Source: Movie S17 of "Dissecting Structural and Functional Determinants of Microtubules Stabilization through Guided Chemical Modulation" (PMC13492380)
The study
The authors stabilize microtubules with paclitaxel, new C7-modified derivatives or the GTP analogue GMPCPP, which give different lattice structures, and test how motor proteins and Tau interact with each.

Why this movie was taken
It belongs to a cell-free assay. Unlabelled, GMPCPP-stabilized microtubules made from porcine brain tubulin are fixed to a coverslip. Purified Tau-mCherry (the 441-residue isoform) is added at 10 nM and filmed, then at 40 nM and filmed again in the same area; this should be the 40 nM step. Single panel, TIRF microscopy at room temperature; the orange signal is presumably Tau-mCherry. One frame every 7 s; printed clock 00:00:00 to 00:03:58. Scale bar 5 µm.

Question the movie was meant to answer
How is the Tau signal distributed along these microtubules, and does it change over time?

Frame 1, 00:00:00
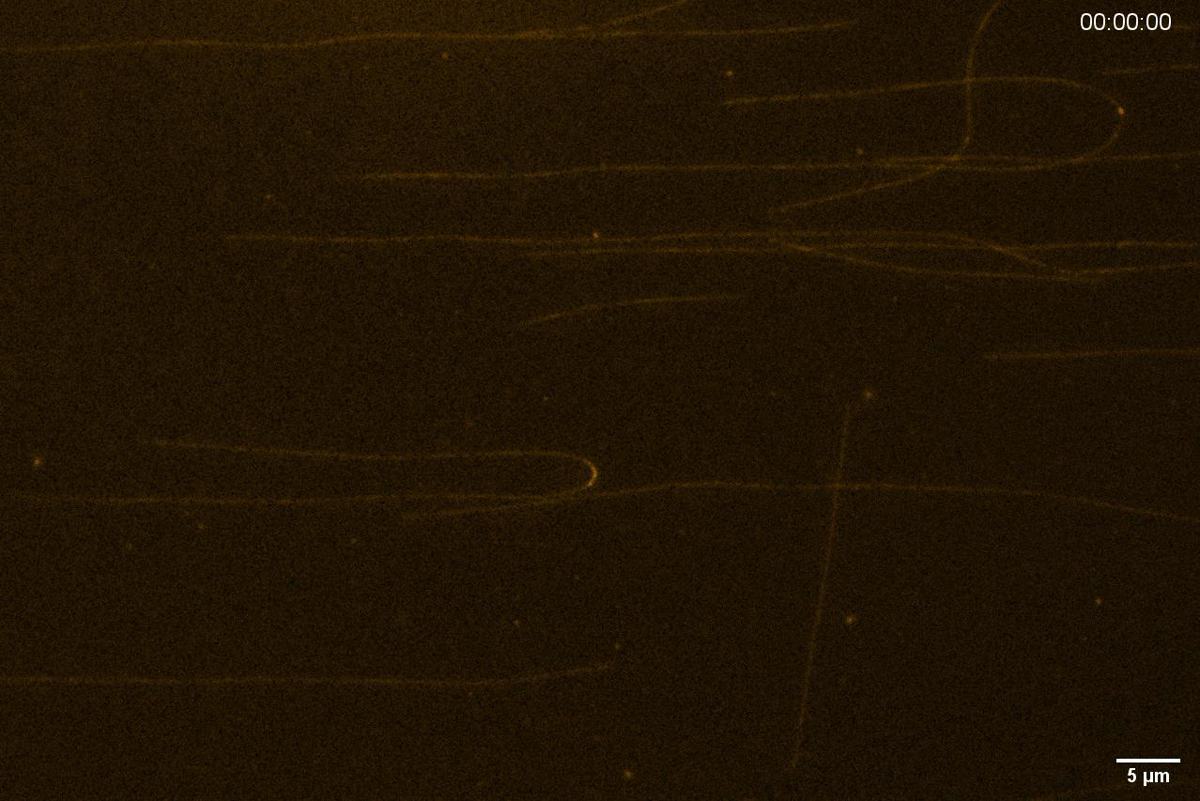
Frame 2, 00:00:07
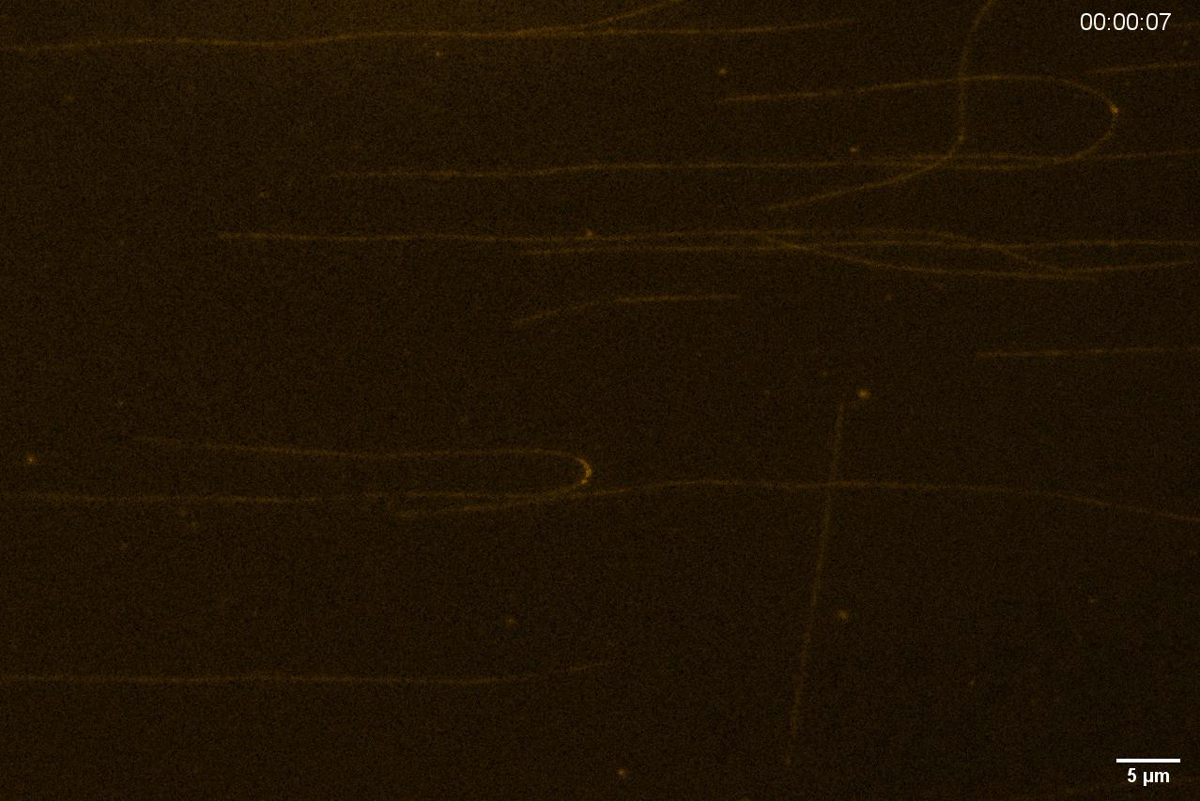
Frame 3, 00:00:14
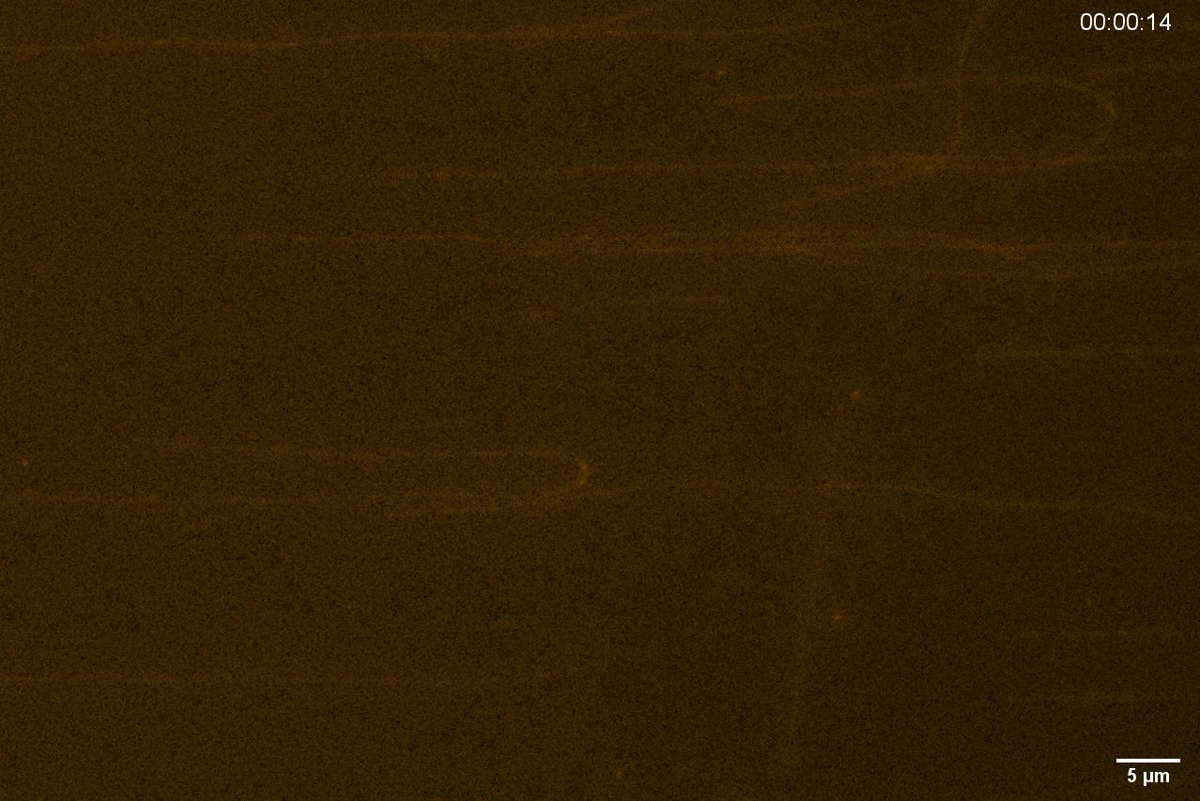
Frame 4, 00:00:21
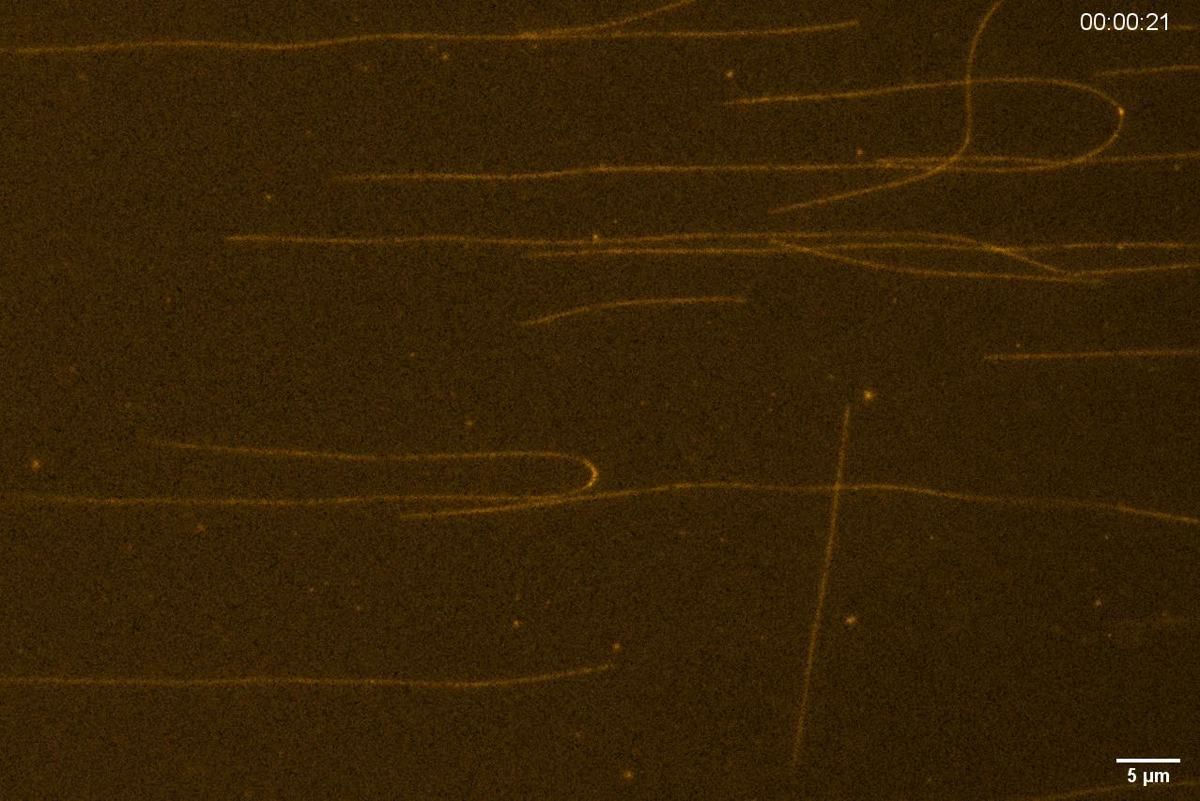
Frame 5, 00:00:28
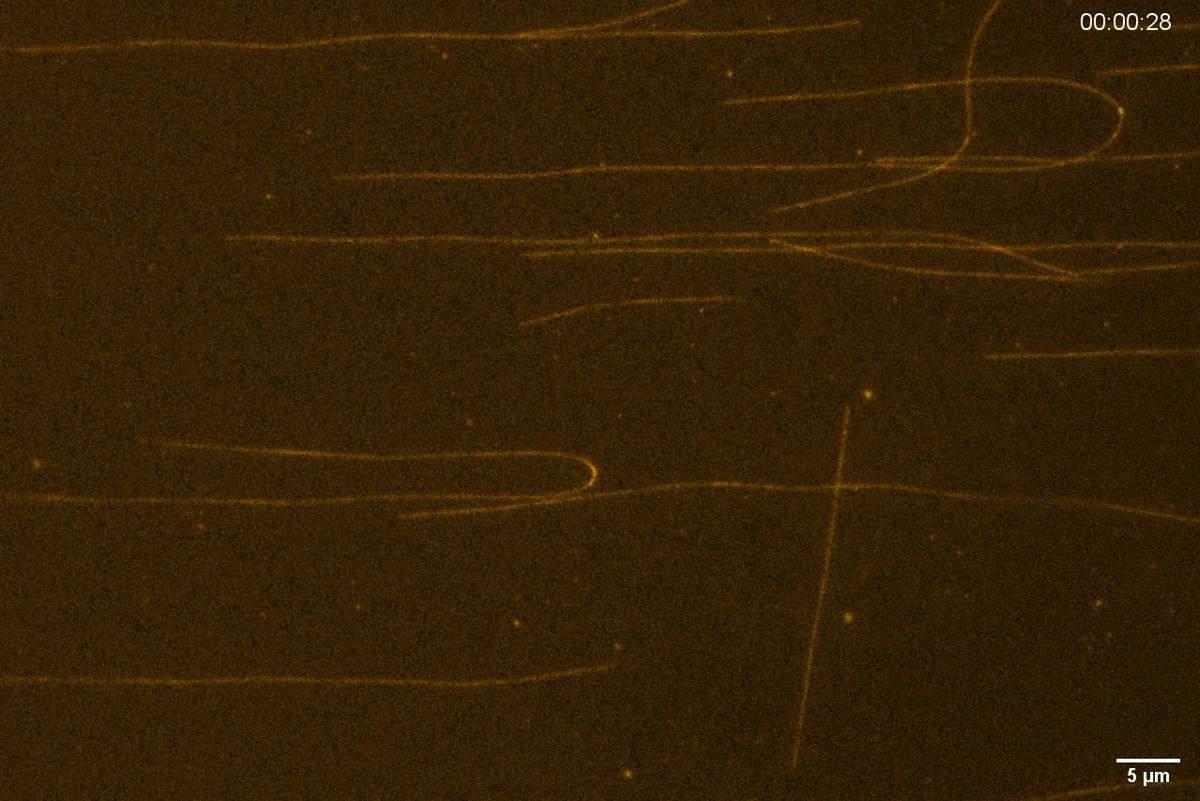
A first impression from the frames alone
Tau is persistently enriched on one tightly bent stretch of an otherwise evenly coated GMPCPP lattice, and the enrichment shrinks when the rest loads. Seen: Tau is nearly fivefold denser on the bend than on straight filaments in frame 1 and about threefold denser from frame 4. The straight coat roughly doubles while the bend gains only about 30%. The arc never spreads into the arms. Known: GMPCPP lattices are extended and disfavour Tau envelopes. Inference: a tube of about 12.5 nm radius bent at about 1.5 µm is strained by roughly 0.8% at its inner and outer walls. That is a sizeable part of the few-percent spacing difference between extended and compacted lattices. The compressed inner protofilaments could therefore offer a local compacted-like, higher-affinity site that is already nearly full at the lower dose. A defect, a stuck aggregate or an envelope confined to the bend would look similar.

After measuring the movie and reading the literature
Extra Tau on one sharply bent microtubule
In one microtubule folded into a tight hairpin, the bend holds about three times more of the neuronal protein Tau than its own straight arms through two 4-minute movies, but whether bending itself causes this is untested and other bent microtubules give mixed results.

First, what could not be tested: nothing in these files straightens the filament, marks damage, shows debris or height, or gives a second GMPCPP field. The cause is therefore open, and the case is one filament.

Tau normally coats GMPCPP microtubules thinly. The source text says so, and others find dense patches there only rarely. Here one filament is folded into a hairpin with a tip radius of about 1 µm, and its bend is bright. Of the two hairpins in the field, one shows this extended arc; the other has only a spot at its sharpest point, which could be debris.

The brightness is real. The bend carries 2.74 ± 0.18 times the Tau of its own arm in frames 4-35 and 3.3-4.0 times in frames 1-2. This is well outside variation along the arm (735 against 269 ± 40, maximum 351). The main movie is unclipped, a straight vertical filament is no brighter than horizontal ones, and the arc is a single ridge.

File si_011 is the same field at 10 nM. The bend is already enriched there, at least 3.3-fold. Through both movies the patch keeps its place and does not spread, although its half-maximum width varies between 1.1 and 2.3 µm. At the 40 nM step the arms double, the bend rises about 1.5-fold, and the excess grows about 25%. That direction fits the reader's partly filled site, but it rests on two pre-loading frames and no affinity was fitted.

Does bending explain it? Independent PTXpost microtubules are mixed. Pooled, envelopes covered 25% of nearly straight length and 66-80% of length curved above 0.1 per µm, and early nucleation rose from 12% to 53%. Filament by filament, however, the curve was more coated than the straight part in only 2 of 4, and one of those may be a tracing kink; the large loop was 73% against 79%, and another stretch 0% against 15%. The pooled trend thus largely reflects a few heavily coated filaments. In si_014 one curved segment held a large envelope from frame 1 while another gently curved filament held only spots (by eye).

I still put bend-linked binding first, at about 45%, ahead of a fixed defect (25%) and a pinned aggregate (18%). Compression of inner protofilaments is inference. The nearest paper opened is PMC13619133, which already reports rare dense patches on GMPCPP; what remains is one patch on a tight bend. Two likely relevant papers and the source's Fig. 4 images could not be viewed, so novelty is uncertain. This deserves a designed test, not a claim.

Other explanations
1. Permanent defect or lattice damage at that place, Tau binding whatever the shape (about 25%). For: fixed place, two sub-peaks, mixed per-filament PTXpost result. Against: coincidence with the curvature maximum. Nothing straightens, so not excluded.
2. Aggregate or surface patch that also pins the hairpin (about 18%). For: glass spots exist and the second hairpin's peak is spot-sized. Against: an arc over 1 µm long following the filament, no off-filament halo. No IRM to check.
3. Chance patch: dense Tau patches do occur rarely on GMPCPP (0.07 per µm in PMC13619133), and this one happened to fall on the bend (about 5%).
4. TIRF height (about 4%). Polarisation is disfavoured by the dim vertical filament; height could not be measured.
5. Two overlapping filaments (about 3%). Only one ridge is seen at the arc; overlap lies 3-5 µm further on and gives 1.5-2x.
Clipping lowers rather than creates the 10 nM ratio; the main movie is not clipped.

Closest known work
Nearest opened: PMC13619133 (passages read). Same: Tau on GMPCPP microtubules is mostly diffuse, with rare envelopes (0.07 ± 0.02 per µm against 0.18 on taxol), so dense patches on GMPCPP are known. Different: the passages returned do not place them at bends. Left as new: one such patch sitting on a tight bend and holding its place through a fourfold Tau step.
PMC13128492 (passages): GMPCPP prevents envelopes; nothing on curvature returned. PMC9589210 (passages): Tau complexes on taxol- but not GMPCPP-microtubules; nothing on curvature returned.
Not readable: PMC6748660 and PMC9613621. From memory, unverified: Tau condensates may have been noted at curved regions, and doublecortin prefers curved microtubules. Searches found no open paper on Tau enrichment at bends; two key papers being closed, absence is weak evidence.

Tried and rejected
A graded curvature-intensity relation over the GMPCPP field: binned means rise in hairpin, loop and S filament, but loop and S mix with crossings, and some high-curvature points are dim (ratio about 1-1.4 on the hairpin trace, about 0.7-1 on a straight filament), mostly trace kinks; not used as evidence. The first trace cut the corner of the arc and was re-centred (a check replaced by). Absolute intensities at 10 and 40 nM were not compared, because display scales differ. The claim that PTXpost supports curvature as the cause was narrowed after comparing coverage filament by filament. Automatic PTXpost tracing also swept in neighbouring filaments, so its coverages are approximate. The 'fixed edges' claim was narrowed to 'fixed position, no spreading'.

